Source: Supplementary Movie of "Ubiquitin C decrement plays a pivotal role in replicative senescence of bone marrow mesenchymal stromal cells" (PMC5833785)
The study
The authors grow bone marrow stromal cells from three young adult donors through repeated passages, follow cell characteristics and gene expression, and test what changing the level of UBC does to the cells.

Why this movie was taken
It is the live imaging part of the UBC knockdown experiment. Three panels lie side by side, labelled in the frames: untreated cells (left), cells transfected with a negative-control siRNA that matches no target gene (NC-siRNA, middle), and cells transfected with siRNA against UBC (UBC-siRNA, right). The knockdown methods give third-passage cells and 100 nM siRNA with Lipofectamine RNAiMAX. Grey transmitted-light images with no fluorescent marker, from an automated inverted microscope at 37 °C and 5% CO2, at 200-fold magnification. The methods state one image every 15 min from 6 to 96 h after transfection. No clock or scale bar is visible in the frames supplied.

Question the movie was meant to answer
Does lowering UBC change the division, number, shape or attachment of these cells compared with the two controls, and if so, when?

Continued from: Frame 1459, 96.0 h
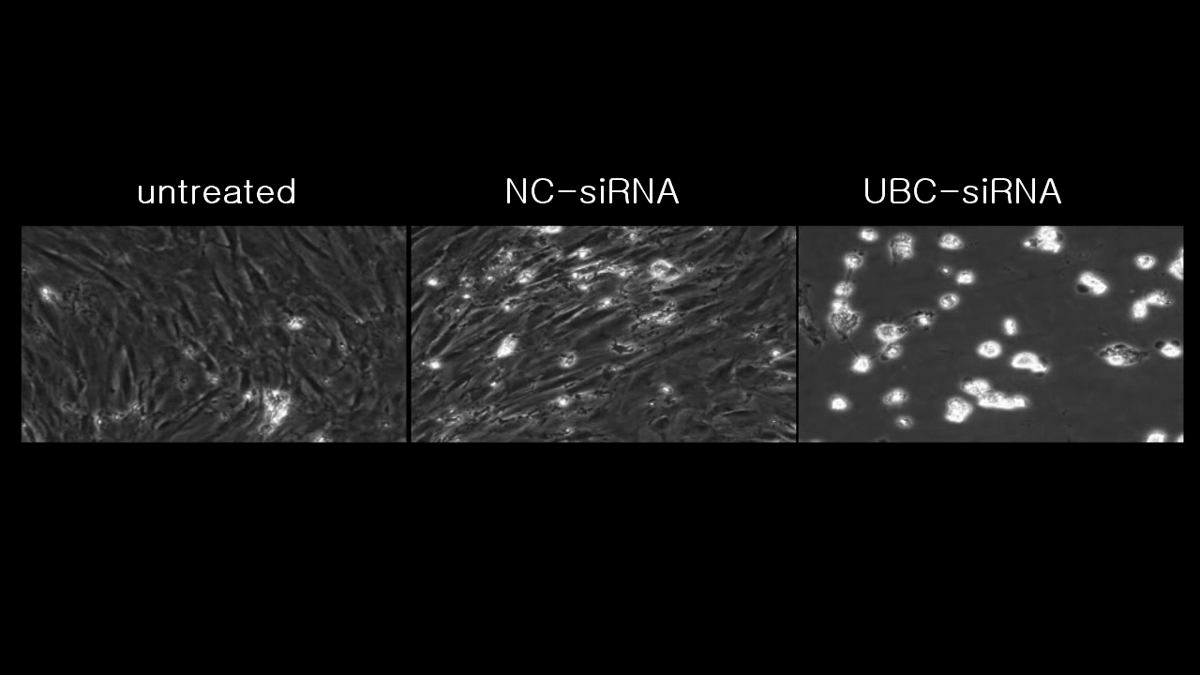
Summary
Bone marrow stromal cells stay spread by balancing focal adhesion against actomyosin tension, and they release that hold briefly to divide. Ubiquitin supports this by marking cyclins, signalling proteins and damaged proteins. At 6 h all three cultures are sparse and spindle-shaped, and until about 20 h all become similarly crowded. Division is visible as a rounded cell that parts into two and flattens within about an hour; UBC-siRNA cells still do this up to about 26.5 h. Untreated and NC-siRNA cells form aligned, nearly continuous sheets by about 53 h, which persist to 96 h despite some bright, probably dying cells. UBC-siRNA cells are clearly sparser from about 24 h and leave wide bare areas by 43 h. From about 48 h they narrow, turn granular and round up for hours, though some still crawl and respread until about 69 h. From 75 h rounding outpaces recovery, and at 91 to 96 h the last spread cells contract. The slow course fits gradual depletion of recycled ubiquitin; UBC siRNA lowered free ubiquitin at 48 h in gastric cancer cells (PMC7432825), but neither UBC nor ubiquitin was measured here.

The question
Partly. In these fields, UBC knockdown clearly changes shape and attachment: the 43.0 h frame shows sparser, more granular cells, 65.3 h many rounded cells among spindles, 79.3 h few spread cells, and 96.0 h almost none, while both controls stay as sheets. Cell coverage, and probably number, falls behind from about 24 h. Division probably falls too: after about 26.5 h I recognise no UBC-siRNA cell splitting in two, whereas untreated cells do so often until about 39 h and occasionally to 90 h. NC-siRNA tempers this, since its splits are frequent only until 31.4 h and rare later. Fewer divisions would agree with mouse fibroblasts lacking Ubc, which proliferate slowly until ubiquitin is restored (PMC3290595). NC-siRNA makes a general transfection effect unlikely, but not an off-target effect of the UBC siRNA. Death is likely but unmarked, and one field per condition gives no statistics.

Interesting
1. One granular UBC-siRNA cell repeatedly swelled and lost clear spaces between about 41 and 61 h, rounded up at 68 to 70 h and never divided or respread; a second, flat cell opened a similar space near 78 h. Ubiquitin-dependent membrane traffic may falter before death, although macropinocytosis, blebbing or general stress could look the same. Low to moderate confidence. Test with dextran uptake, endosome, lysosome and endoplasmic reticulum markers, and an siRNA-resistant UBC rescue.

2. Rounding was at first reversible: one crawling cell drew into a compact body and respread twice, near 59 to 62 h and 63 to 67 h, without a second daughter. Rounding after adhesion loss can resemble mitotic rounding (PMC10165398), so rounded cells should not be counted as divisions unless they split. Moderate confidence. Test by imaging paxillin with a caspase or membrane-integrity reporter, with and without a myosin inhibitor, plus a histone marker to exclude mitosis.

3. Several cells contracted within about an hour of 91 h, including one far from the others, and two connected cells let go in sequence near 95 h. Tension or signals may spread between weakened neighbours, but the distant cell favours a shared disturbance or chance. Low confidence. Test with many fields, spatial statistics and laser detachment of single cells.

